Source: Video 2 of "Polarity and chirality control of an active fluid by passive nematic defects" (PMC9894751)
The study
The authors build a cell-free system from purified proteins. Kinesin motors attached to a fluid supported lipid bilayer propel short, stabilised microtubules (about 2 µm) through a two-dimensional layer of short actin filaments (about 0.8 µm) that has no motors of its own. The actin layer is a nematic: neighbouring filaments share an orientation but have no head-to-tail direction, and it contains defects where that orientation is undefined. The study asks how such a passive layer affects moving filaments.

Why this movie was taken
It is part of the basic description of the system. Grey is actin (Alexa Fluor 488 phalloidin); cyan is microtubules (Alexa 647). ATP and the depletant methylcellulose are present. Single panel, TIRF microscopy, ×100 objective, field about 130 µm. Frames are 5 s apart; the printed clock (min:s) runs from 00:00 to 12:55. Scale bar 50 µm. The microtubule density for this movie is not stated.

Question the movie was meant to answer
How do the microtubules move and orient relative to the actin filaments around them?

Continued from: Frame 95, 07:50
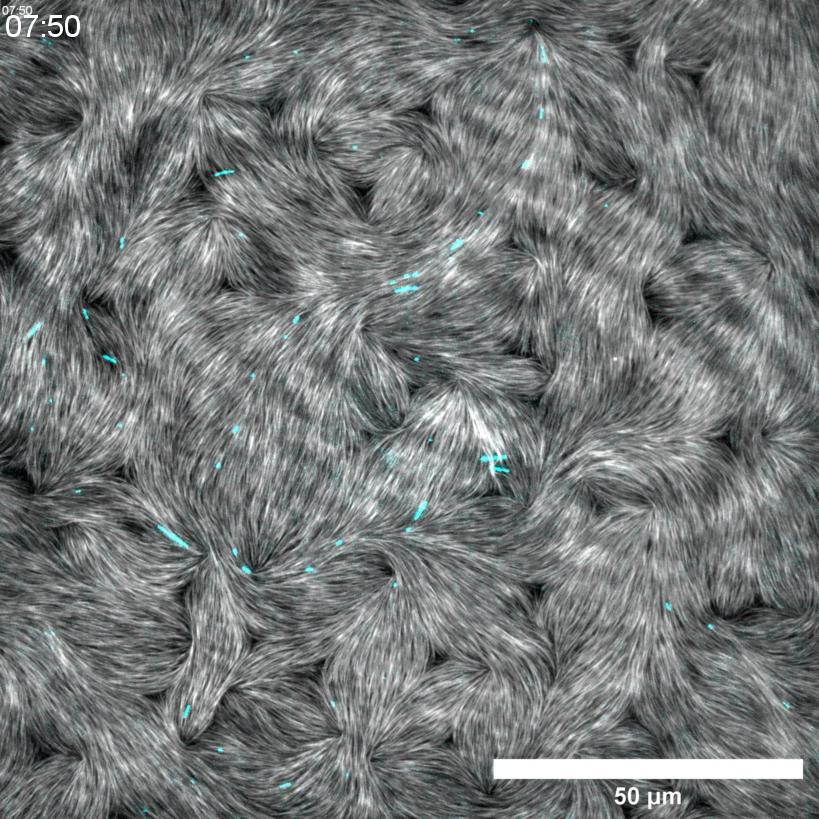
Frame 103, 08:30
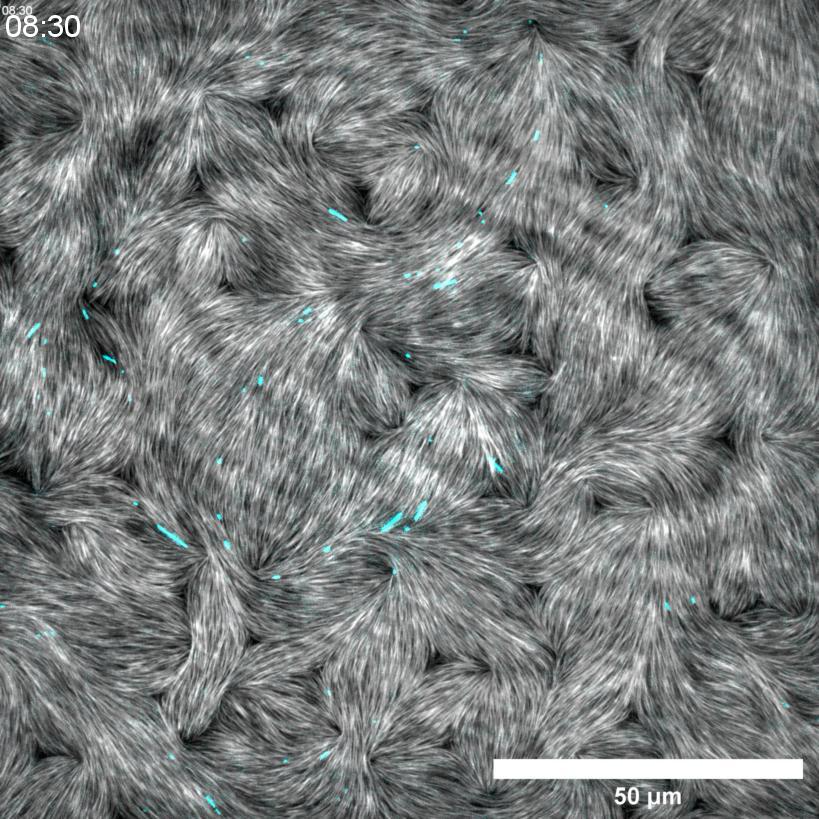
The actin has now captured microtubules that recently seemed able to ignore it. At the upper left, the crossing microtubule turned by roughly 40° within about 15 s, then followed the oblique actin for the rest of the interval, still at about 0.5 µm/s. This corrects the 07:50 reading: crossing was temporary, and its small earlier rotation may not have been mere wobble. Alignment cost it no clear speed.

Right of centre, the transverse pair separated. The faster one ran off at about 0.5 µm/s, curved down the fanned actin, drew alongside a slow microtubule and moved beyond it. The slower one rotated steeply almost in place, roughly onto the bright actin's axis. Steric torque could turn a microtubule without much gliding, although pivoting about a stuck point is possible.

In the lower-left column, the microtubule passed through the closed end and joined oblique actin beyond, so that defect redirects traffic without trapping it. The main defects persist.

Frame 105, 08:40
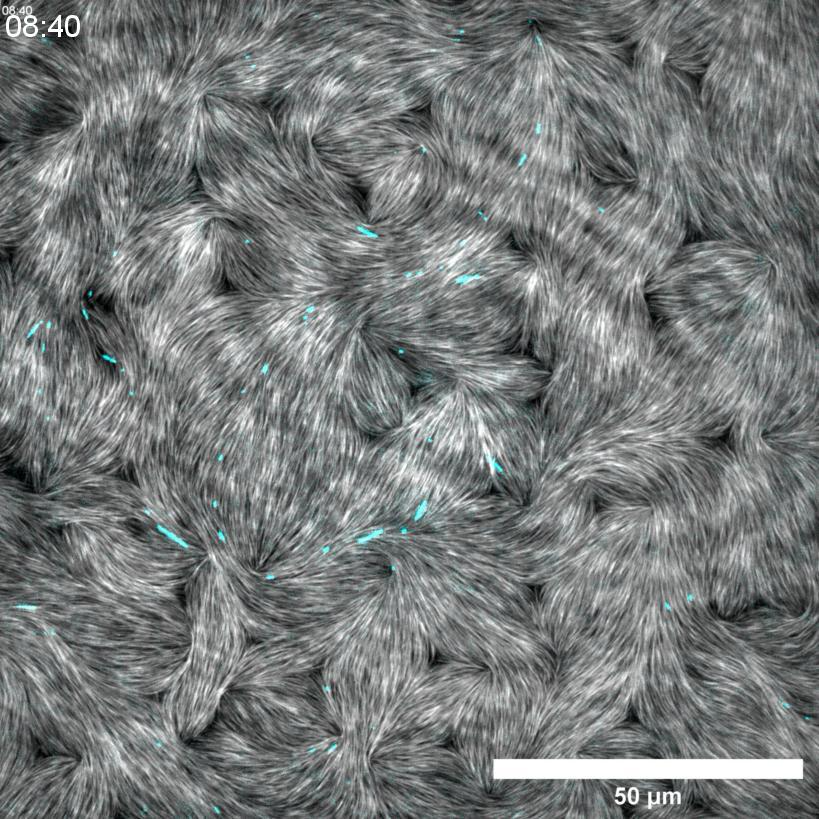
The actin is still keeping motile microtubules on its local axis, even beside a defect. The microtubule captured at the upper left passed just below a dark defect at about 0.5 µm/s, flattening slightly with the actin there, so its alignment has lasted beyond the first turn. Near the left edge, another entered along transverse actin at a similar speed.

Below centre, the fast microtubule left its nearly stationary neighbour and rotated by roughly 15° with the curved lane at 0.4 µm/s, toward a slow one ahead. Near the upper defect, a follower at about 0.35 µm/s closed on a leader at 0.1. Speed therefore still differs between microtubules on the same actin, probably through motor engagement.

Right of centre, the steeply turned microtubule stayed on the bright actin's axis without gliding, so alignment does not restore motion. At the upper left, a dim actin patch partly filled in with no microtubule on it, probably a passive fluctuation; the main defects persist.

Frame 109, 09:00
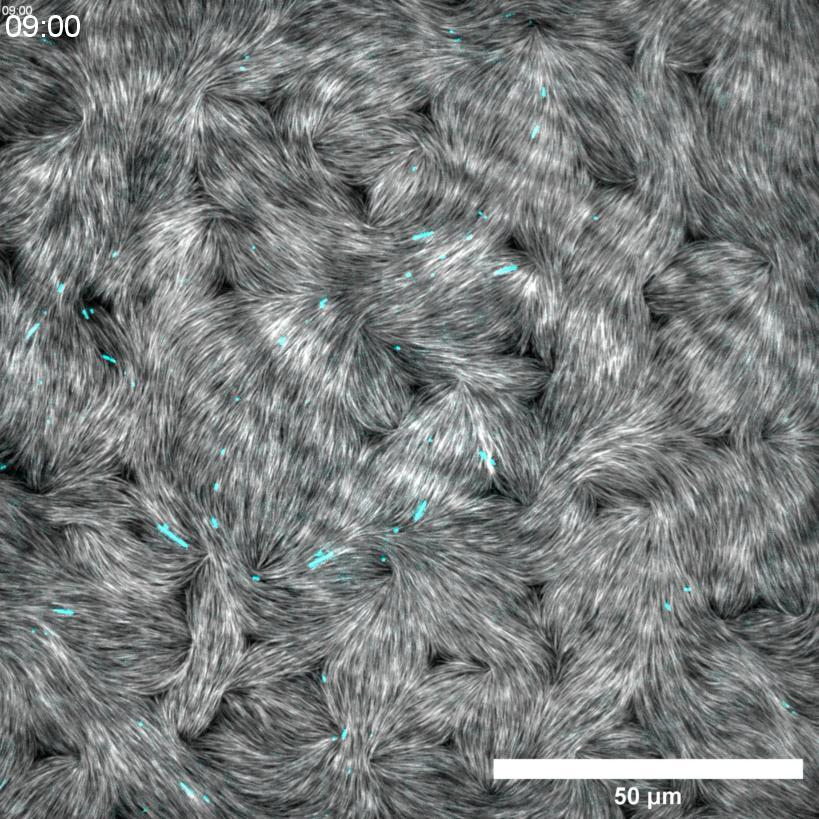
The actin has now delivered the formerly crossing microtubule into the central lane. It followed the trough-shaped bend below the dark defect, turning by roughly 35–40° and holding about 0.45 µm/s, so its capture has lasted through a second turn. The turn was gradual and matched the actin's curvature, as expected for continuous steric guidance.

Below centre, the fast microtubule kept about 0.4 µm/s along its curved lane and caught the nearly stationary one ahead. By 09:00 they lay side by side, so overtaking may be starting. Near the upper defect, the leader sped up from 0.1 to nearly 0.3 µm/s, leaving the follower slightly farther behind. Motor engagement or local resistance can evidently change within seconds.

At the far left, one microtubule climbed steep actin at about 0.5 µm/s past a stationary neighbour. Microtubules at the adjacent actin-poor defect barely advanced, so sparse actin does not guarantee faster gliding; surface sticking may hold them.

Actin brightness shifted in places without microtubules, and the main defects persist.

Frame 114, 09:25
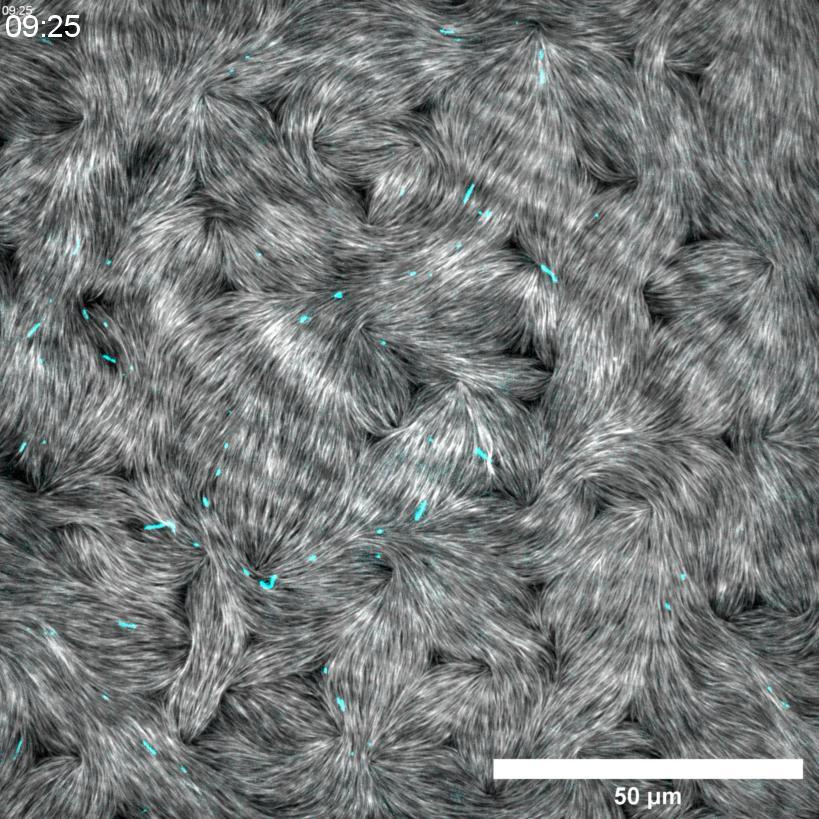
The actin has split traffic from the central band into two directions. The formerly crossing microtubule, still gliding at about 0.4 µm/s, turned upward by roughly 45° with the fanning actin. The one to its right, the same long microtubule that doubled back at 07:00, rounded the bend at the neighbouring defect at about 0.3 µm/s, turning downward by some 60° and retracing its own path of 03:20–04:00. Local actin geometry can therefore separate microtubules as well as gather them.

Below centre, the fast microtubule pulled clear of its slow neighbour and reached the right-hand paired defect, where a sharp hook formed by 09:25. It had glided for over four minutes as a single filament about 5 µm long, and no other of similar brightness was close, so the hook is probably that filament buckling: rear motors kept pushing while its front end was held.

Beside the left-hand paired defect, the long, apparently arrested microtubule kinked after about 09:10, then slid about 3 µm into transverse actin. Its arrest, treated earlier as persistent, now looks reversible; release from a stuck point or renewed motor engagement could explain this.

Near the upper defect, the follower, at 0.35 µm/s, closed on the leader at 0.25. The main defects persist.

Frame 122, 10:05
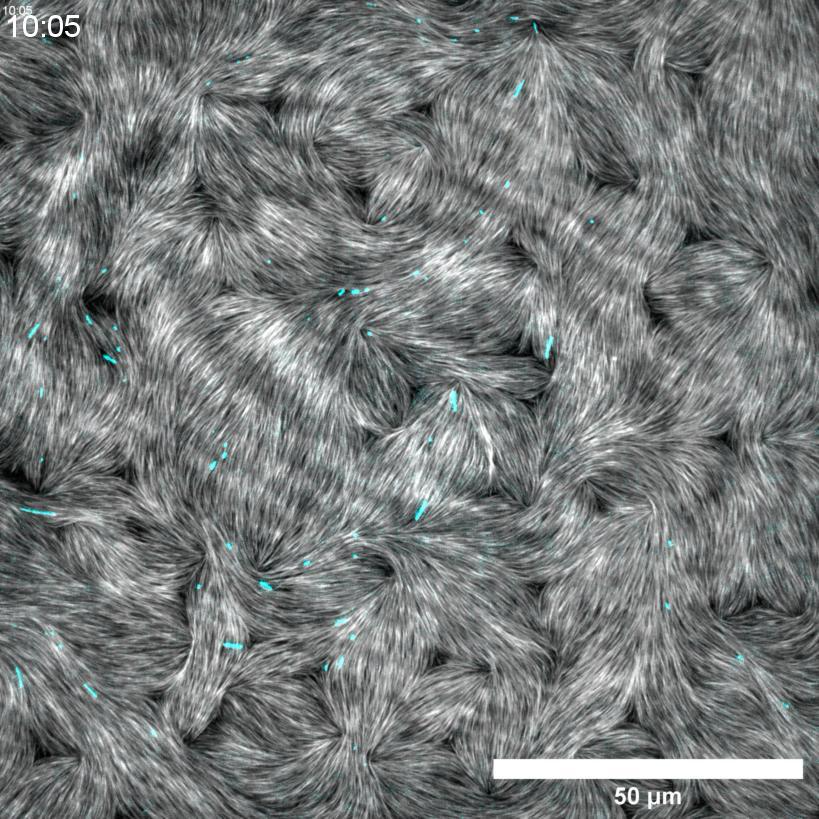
A microtubule has come apart at a defect, and a lasting arrest proved reversible. At the right-hand paired defect, the hooked microtubule, about 5 µm long, was by 09:35 two pieces of about 2.7 µm, which together match its former length and roughly its former brightness. The leading piece stayed put, while the trailing piece slid off past it, away from the defect, and curved off with the actin at about 0.4 µm/s. Rear kinesins probably kept pushing against a pinned front until the sharp bend broke; kinesin-driven buckling breaks microtubules at high curvature in other assays (PMC13159159). Separation of two filaments joined end to end is less likely but not excluded.

The long microtubule beside the left-hand paired defect, motionless for minutes, glided about 20 µm along the transverse actin at 0.5 µm/s, so its kinesin drive was recoverable; release from a stuck point fits better than permanent motor loss. Right of centre, the microtubule resting on the steep bright actin also moved off along it, at about 0.25 µm/s.

Another microtubule entered the narrow lower-left column side-on and, by 10:05, lay across it, holding about 0.45 µm/s. Unlike the one that turned at 07:30, it was not captured, so steering remains probabilistic.

The formerly crossing microtubule followed the fanned actin toward the upper defect. The main defects persist.

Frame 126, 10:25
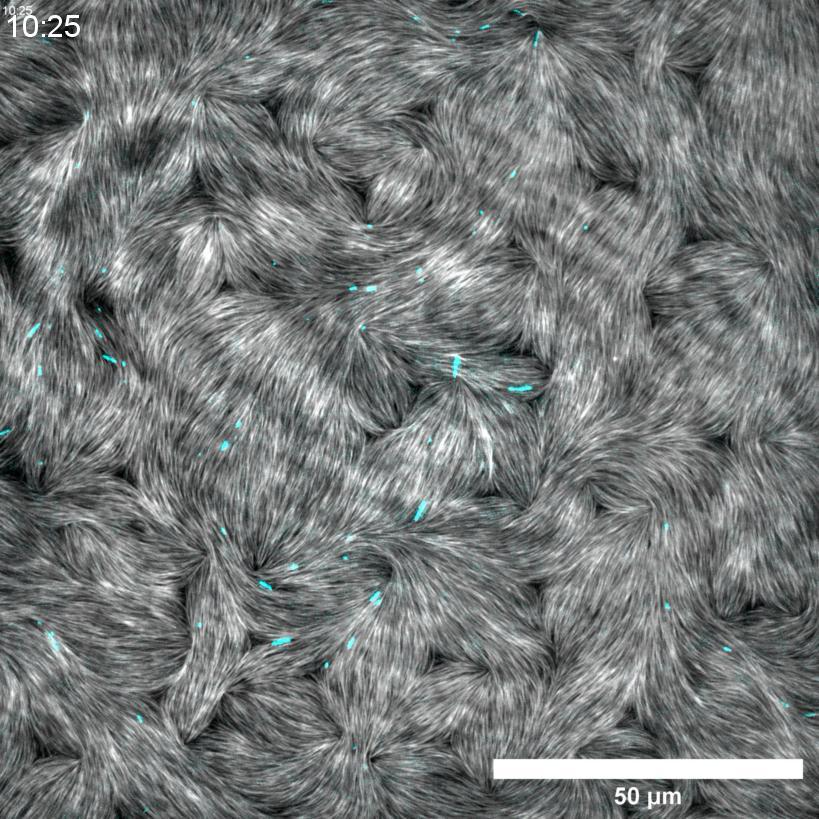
The actin lattice again both turns and admits moving microtubules, side by side. Right of centre, the long microtubule on its second pass descended steep actin to the closed end of a lens-shaped band, bent visibly at 10:15 as its front entered the turn, then glided back along the band. Its heading rotated by roughly 85–90° while it held 0.4–0.45 µm/s, so a sharp turn need not cost much speed. It took the same corner before 05:00, which shows that this route is set by the standing actin pattern. Nearby, another passed through the defect capping the bright fan and entered the same band almost perpendicularly, at about 0.3 µm/s. It probably kept the heading the fan gave it and wedged between filaments; whether it will be captured is still open.

The microtubule crossing the lower-left column had held about 0.45 µm/s inside it. It dropped to 0.3–0.35 µm/s only at the far edge, as it tilted by about 25° toward the oblique actin beyond, then sped up to about 0.55. Slowing here went with the turn and not with the crossing itself, unlike in the crosser of 03:20; altered motor engagement remains possible.

The formerly crossing microtubule reached the upper defect at about 0.4 µm/s, still aligned. The main defects persist.

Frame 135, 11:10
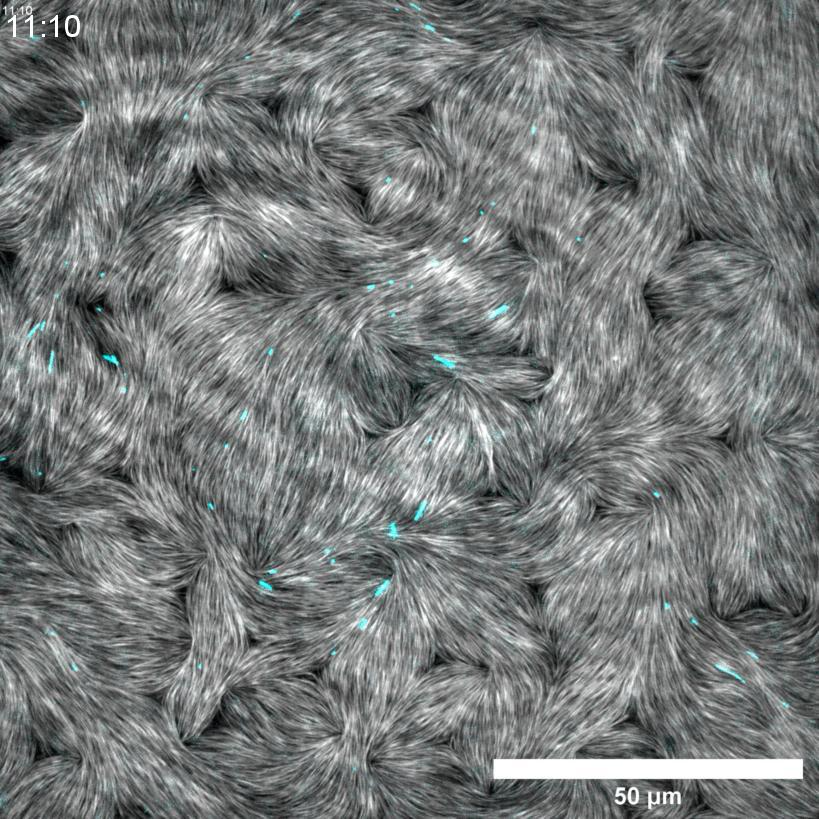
The actin admitted the lens-band crosser without capturing it there, then turned it beyond. Right of centre, that microtubule spent about 15 s almost across the band at only 0.1–0.15 µm/s, then emerged, sped up to at least 0.3 µm/s and rotated by roughly 50° onto the oblique actin. Slow crossing followed by faster, aligned gliding fits relief of steric resistance. The other microtubule kept to the band, at about 0.3 µm/s.

Below centre, the microtubule that had crossed the lower-left column was likewise steered: at about 0.4 µm/s it curved up the actin lane and overtook a slower one. Ahead of it, the trailing piece of the broken microtubule rounded the single defect to the right of the paired ones at about 0.25 µm/s and entered the transverse actin steeply. A piece only about 2.6 µm long thus still glides and turns with the actin.

At the far left, an incoming microtubule turned upward, slowing from about 0.5 to 0.3 µm/s. At the nearby actin-poor defect, one slid into a stationary neighbour, forming a V that nearly closed by 11:10, possibly through depletion attraction. The main defects persist.

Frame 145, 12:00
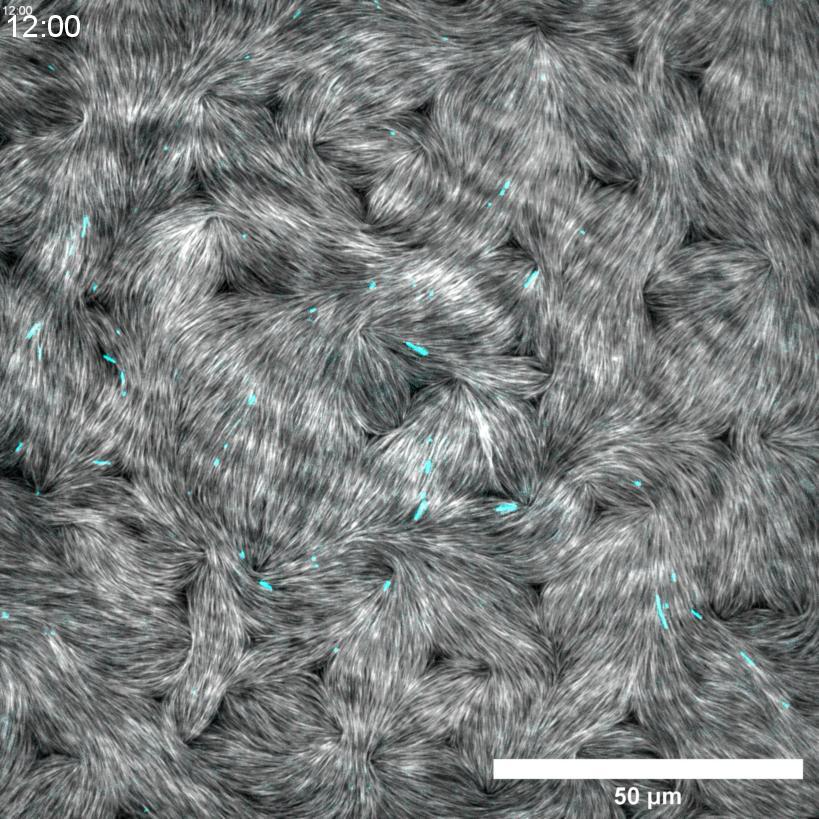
The actin split traffic at one junction, and speed and steering proved separable. Below centre, a microtubule approaching the defect to the right of the paired ones at about 0.33 µm/s passed it, drew past two slower microtubules, then turned by roughly 45° into the transverse band, reaching about 0.6 µm/s. The slower two, the trailing piece of the broken microtubule and a smaller companion, kept to steep headings into the bright fan at about 0.25 and 0.2 µm/s. Entry angle and motor engagement may together decide which actin captures a filament.

At the lower right, another microtubule left oblique actin and rotated by about 45° onto a near-vertical stretch, averaging 0.3 µm/s. Right of centre, the former lens-band crosser steepened by some 30° with its actin at just 0.15 µm/s, so slow gliding still allows guidance.

At the far left, the upward-turned microtubule recovered to about 0.45 µm/s along steep actin, so its slowing was temporary. The V at the actin-poor defect came apart from about 11:50, one partner sliding out down the steep actin; the near-closure at 11:10 was therefore not stable bundling. The main defects persist.

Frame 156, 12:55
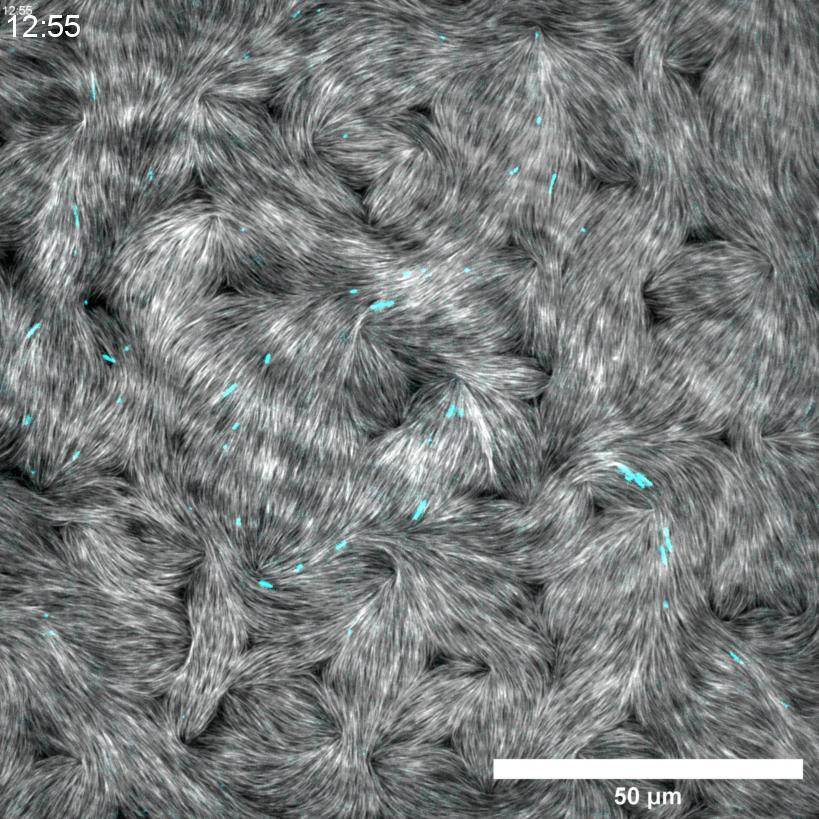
The actin has carried one microtubule around a closed circuit for a second time. The long microtubule that doubled back at 07:00 has since travelled the central band, the bend right of centre and the lens-shaped band, and at the central defect it repeated its hairpin: its heading swung by roughly 130° as it slowed from about 0.3 to 0.2 µm/s, its body hooked near 12:35. Each lap covered roughly 70 µm in just under six minutes. The same slowing on both laps supports steric resistance at that bend, and the repeated route shows a standing actin pattern.

Left of centre, another cut across steep actin at about 0.45 µm/s until 12:35, then rotated by some 45° towards its axis without clear slowing, so crossing again ended in capture.

At the lower right, two microtubules entered one actin arch from opposite ends, each at about 0.4 µm/s, and met by about 12:50; whether they pass is unseen. Such meetings are uncommon: over the movie, about 95% of the microtubules sharing a stretch of busy lane went the same way. Apolar actin leaves direction to each filament's polarity, but the bends and defects feeding a lane may sort which way filaments enter it.

The main defects persist, nearly all within about 1 µm of where they began, so sparse traffic leaves the actin architecture largely unchanged.

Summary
Lipid-anchored kinesins propel microtubules, while the motor-free actin nematic steers them, probably through steric resistance to off-axis motion. From 00:00 most elongated microtubules lay along neighbouring actin, and by 01:40 gliding at up to about 0.5 µm/s maintained that alignment through bends. Around defects, actin turned microtubules almost completely around (05:00; hairpins by 07:00 and 12:55), merged traffic and split it again (09:25). One long microtubule lapped a closed actin circuit twice, about 70 µm in just under six minutes each time.

Propulsion stayed individual: microtubules on one lane differed in speed, caught up and usually separated (06:10–06:35). Steering was probabilistic: some cut across actin (03:20, 07:30, 10:05, 12:35), though several later aligned. One microtubule arrested for minutes kinked and glided off (09:10–10:05); another hooked at a defect and came apart (09:25–09:35); a few never moved. Actin brightness fluctuated locally, but nearly all mapped defects stayed within about 1 µm to 12:55.

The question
The movie answers this clearly. About 70% of gliding steps ran within 10° of the local actin axis and nearly 90% within 20°, and long microtubules also lay preferentially along it. The tracks from 05:00 to 07:00 and 08:30 to 09:25 show this best. Different microtubules passing the same place more than a minute apart followed the same axis within 15° in 85% of comparisons, against 16%, the chance level, in the study's movie without actin, which has denser microtubules. Actin itself has no direction, and opposite travel occurs (01:40; two met head-on by 12:50), yet busy lanes are largely one-way. Guidance is incomplete, as the crossings show. The steric mechanism and the cause of speed differences remain inferences.

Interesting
1. Traffic in shared lanes is about 95% one-way, against 66% if each microtubule chose at random. Bends and defects may sort filaments by their route in, or few sources may feed each lane. Confidence is high for the pattern and low for the cause. Test with polarity-marked microtubules entering from random positions, and by changing the defect layout.

2. At 09:25–09:35 a microtubule about 5 µm long hooked at the right-hand paired defect and became two of about 2.7 µm; the front piece stayed and the rear glided on. Motor-driven buckling and breakage seems likeliest; confidence is moderate, since two end-to-end filaments could separate. Test with faster imaging and segment-labelled microtubules.

3. A narrow bright actin streak in the fan right of centre was brightening by 07:20, before two microtubules reached it at about 07:40, and was still visible at 12:55. Microtubules therefore probably did not start it, though they might have sharpened it. Test with microtubule-free and ATP-free controls.

4. The first column crosser slowed (03:20), but the second (10:05) and the upper-left crosser (07:30) hardly did. Across 17 microtubules followed both along and across actin, mean speeds were nearly equal, so crossing has no general cost here. Packing, length or motor number may decide between crossing and capture; confidence in the cause is low. Test by varying actin density, microtubule length and kinesin density.

